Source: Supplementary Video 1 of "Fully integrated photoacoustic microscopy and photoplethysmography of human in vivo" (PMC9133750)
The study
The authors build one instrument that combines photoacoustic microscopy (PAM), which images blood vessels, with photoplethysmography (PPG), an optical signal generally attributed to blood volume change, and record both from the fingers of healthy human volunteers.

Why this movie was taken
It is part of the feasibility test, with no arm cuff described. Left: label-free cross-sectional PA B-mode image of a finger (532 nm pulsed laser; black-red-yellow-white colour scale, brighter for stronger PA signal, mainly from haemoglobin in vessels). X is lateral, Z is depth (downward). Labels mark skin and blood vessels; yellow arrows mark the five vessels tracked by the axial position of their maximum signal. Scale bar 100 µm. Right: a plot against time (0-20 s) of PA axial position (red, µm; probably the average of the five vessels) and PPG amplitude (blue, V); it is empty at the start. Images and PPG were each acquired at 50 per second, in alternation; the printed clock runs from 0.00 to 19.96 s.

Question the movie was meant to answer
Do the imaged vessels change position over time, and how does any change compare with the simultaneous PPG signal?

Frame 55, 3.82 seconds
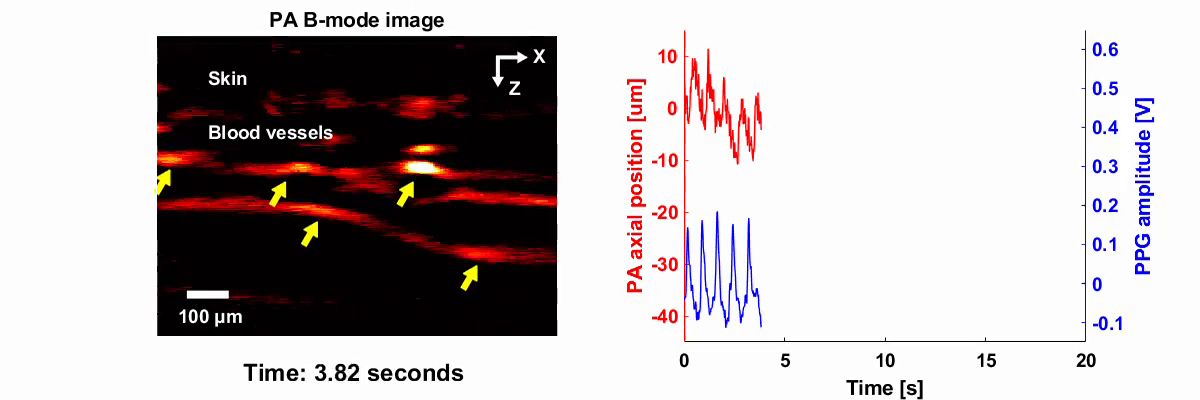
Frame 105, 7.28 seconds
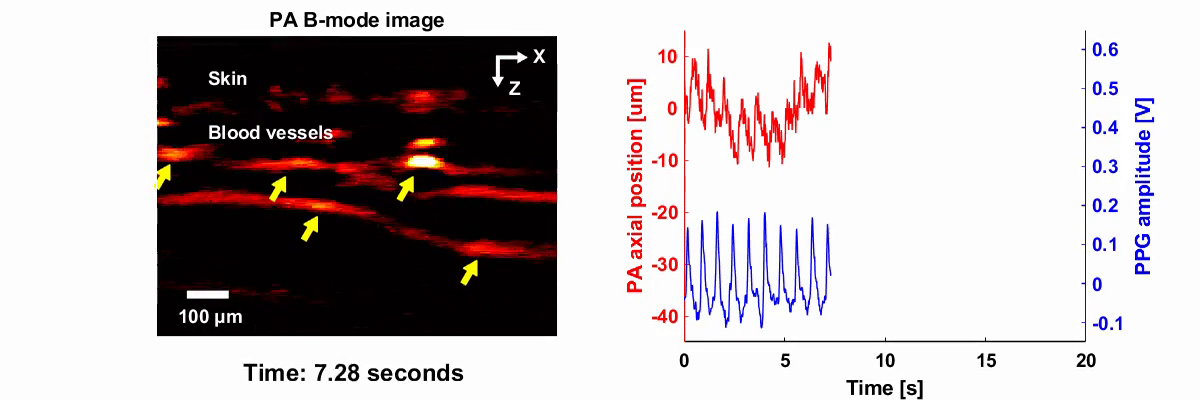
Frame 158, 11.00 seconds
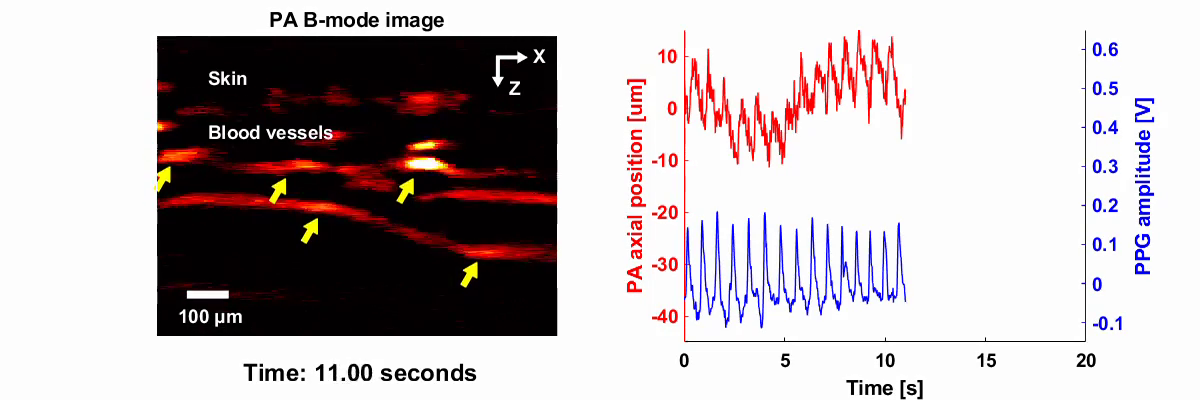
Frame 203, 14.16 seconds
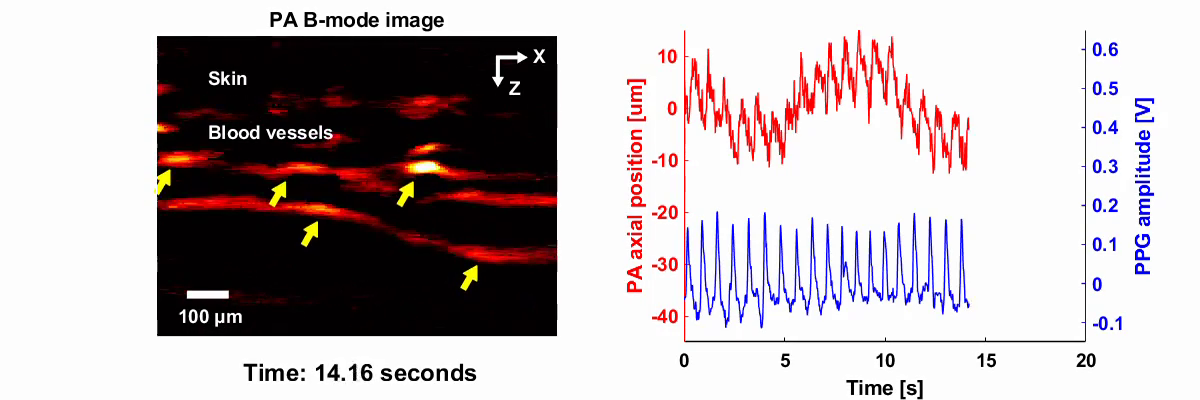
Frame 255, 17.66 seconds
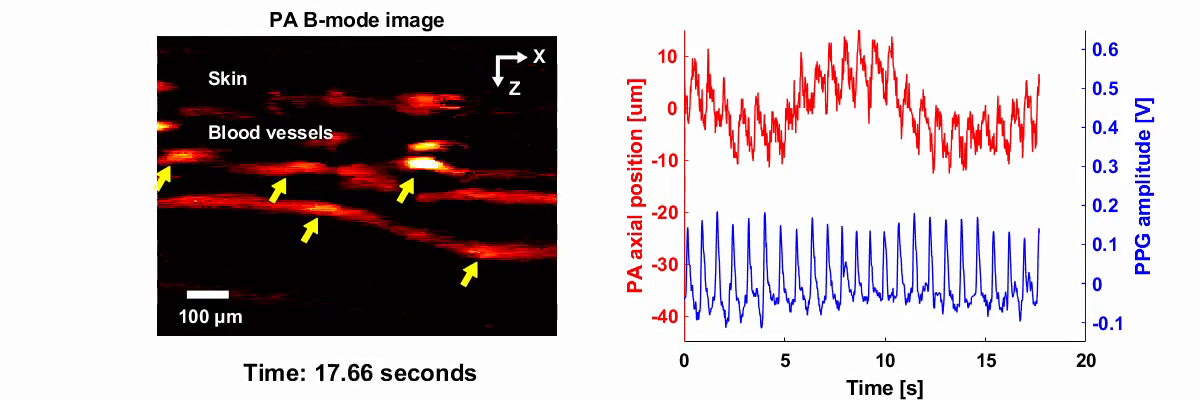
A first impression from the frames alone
The delay between heartbeat-linked dermal motion and the PPG pulse slides smoothly by about 0.4 s and back. Seen: the vessels jump surfaceward about 0.25-0.35 s after the PPG peak in the deep spells (3-5 s, 12-14 s). The jump comes within about 0.1 s of the peak near 7-9 s, and with or slightly before it after 17 s. The change is graded beat by beat and reverses once. Established: pulse transit within a finger is far too short to vary this much. Inference: depth motion is not a fixed mechanical response to the filling that PPG reports. Two motion sources (arterial swelling and cardiac recoil of the arm or body) could trade dominance, or the two signals could be misaligned in time (next finding).

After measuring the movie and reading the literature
Sliding pulse delay is a two-second misalignment
The delay between finger-vessel motion and the optical pulse seems to slide by almost half a second, but most probably only because the two recordings are drawn about two seconds out of step while the heart rate drifts; once shifted, they keep a nearly fixed timing.

With every heartbeat the vessels in this finger jump towards the surface, and the optical pulse (PPG) rises. The first reader saw the delay between them slide smoothly. The pixels bear this out: 27 jumps and 27 PPG pulses, with a jump-to-peak delay of about +0.3 s near 2.5 s, zero near 8 s, +0.28 s near 12-14 s and -0.14 s near 18 s. It turns four times, not once. The red trace is faithful to the images: my tracking matches it at zero lag (r 0.954), with the same slide.

The slide is most probably not physiology. Beat intervals vary between about 0.65 and 0.81 s, giving each stretch of heartbeats a signature. Vessel and PPG intervals match poorly as drawn (r 0.25) but well when each jump is paired with the PPG pulse three beats later (0.84). Then 24 of 24 pairs lie within 50 ms of one difference, -2.02 s (sd 0.018 s, no trend); as drawn, 5 of 27 lie within 50 ms of their median. Both halves of the movie agree. The delay can be predicted from the PPG alone, as the next three intervals minus 2.02 s (r 0.987, slope 0.98). Derivative cross-correlation, without beat picking, peaks at +2.00 s. No shuffled interval series of 20,000 did as well, and 20 of 50,000 phase-randomised ones did.

Two checks gave no support. Jump size does not follow PPG pulse size at the three-beat shift (r -0.41). With slow heart-rate variation removed, interval matching is weak and slightly better at two beats (0.42) than three (0.33). The match therefore rests mainly on about two slow heart-rate cycles, and I put the offset at 95%.

Seen: a constant shift of about 2 s, near 100 samples, accounts for the slide. Untested: its cause, whether different start frames, trimming or a buffer. Slow depth predicts the delay less well. Two competing motion sources are not needed, though without an ECG or accelerometer a recoil component cannot be excluded. The reader's main inference, that depth motion is not a fixed response to what PPG reports, is not supported; the misalignment offered as an alternative fits.

The paper plots the traces in Fig. 4b as "completely in phase", though its dotted lines meet the vessel trace at changing phases. It reports no offset. Its heart-rate agreement is unaffected. This is one volunteer and one movie; Fig. 5 was not testable in print, and Supplementary Fig. 2 could not be displayed. The raw 50 Hz files would settle the cause. As biology, the finding is an artefact.

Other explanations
1. Two motion sources trading dominance (arterial swelling and cardiac recoil): would have to reproduce, by coincidence, a unit-slope relation to the next three PPG intervals and the interval match at a three-beat shift. For it: jump sizes do not match at k=3, and no ECG or accelerometer exists to exclude a recoil component. 2-3%.
2. Delay set by slow depth or contact pressure: correlates with depth (r -0.54; -0.77 in the middle beats, residual 0.068 s), but the offset model leaves 0.020 s, and the remainder is unrelated to depth (r -0.17). About 1%.
3. Genuine pulse-transit change with breathing: 0.46 s is far too large within a finger (established knowledge). Below 1%.
4. Wrong choice of jump or smoothing: one jump per beat; half-rise times give the same k=3 minimum (0.019 s), noisy foot times also favour k=3 (0.050 s), image-only jumps agree (0.031 s). Below 1%.
5. An offset of another size: k=2 and k=4 have sd near 0.05 s with trends; all k from -8 to -13 give at least 0.098 s. The cross-correlation alias near -7.1 s corresponds to k=-9 and -10, sd 0.109 and 0.098 s. The weak fast-interval test slightly prefers k=2, but k=2 leaves a 0.16 s range. Rejected.

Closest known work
Nearest: PMC9133750 (source, opened): same traces; calls them completely in phase; no sliding delay or offset.
PMC8259315 (opened, passages): same group's finger PAM at 50 Hz; heartbeat displacement of about 24 µm on slow motion, attributed to arterial pulsation; heart rate checked with a smartphone sensor, no simultaneous trace, so no delay.
PMC4440202 (opened, passages): argues that arterial pressure deforms the dermis and so shapes green-light PPG; reports counter-phase pulsation in adjacent skin areas. Supports a mechanical link; that phase difference is spatial, not a slide in time at one place.
PMC5074491, PMC5643323, PMC6774289 (search abstracts only, not opened): dermis deformation and PPG; capillary origin of PPG; correlation lags between heart rate and pulse features in slow breathing.
What is left as new is only a diagnosis of this recording: the roughly 2 s offset, which none of my four searches returned. It is not new biology.

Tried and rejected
Hilbert phase lag: shows the slide but wraps; not used for timing. First image tracker: two windows holding static labels were pinned (skin shift 0); redone without labels, where two narrow deep windows still tracked poorly and the median was used. Trace-tip detection locked onto the right axis; fixed in a check (clock agreement within 0.05 s, last frame 0.11 s). Repeated frames: none (minimum frame difference 3.0). Slow depth as driver: weaker than the offset. Jump size against PPG size as an independent alignment test: failed, no peak at k=3. Fast beat intervals: broad weak maximum at k=2-4. Opening the supplement pages as images failed twice.

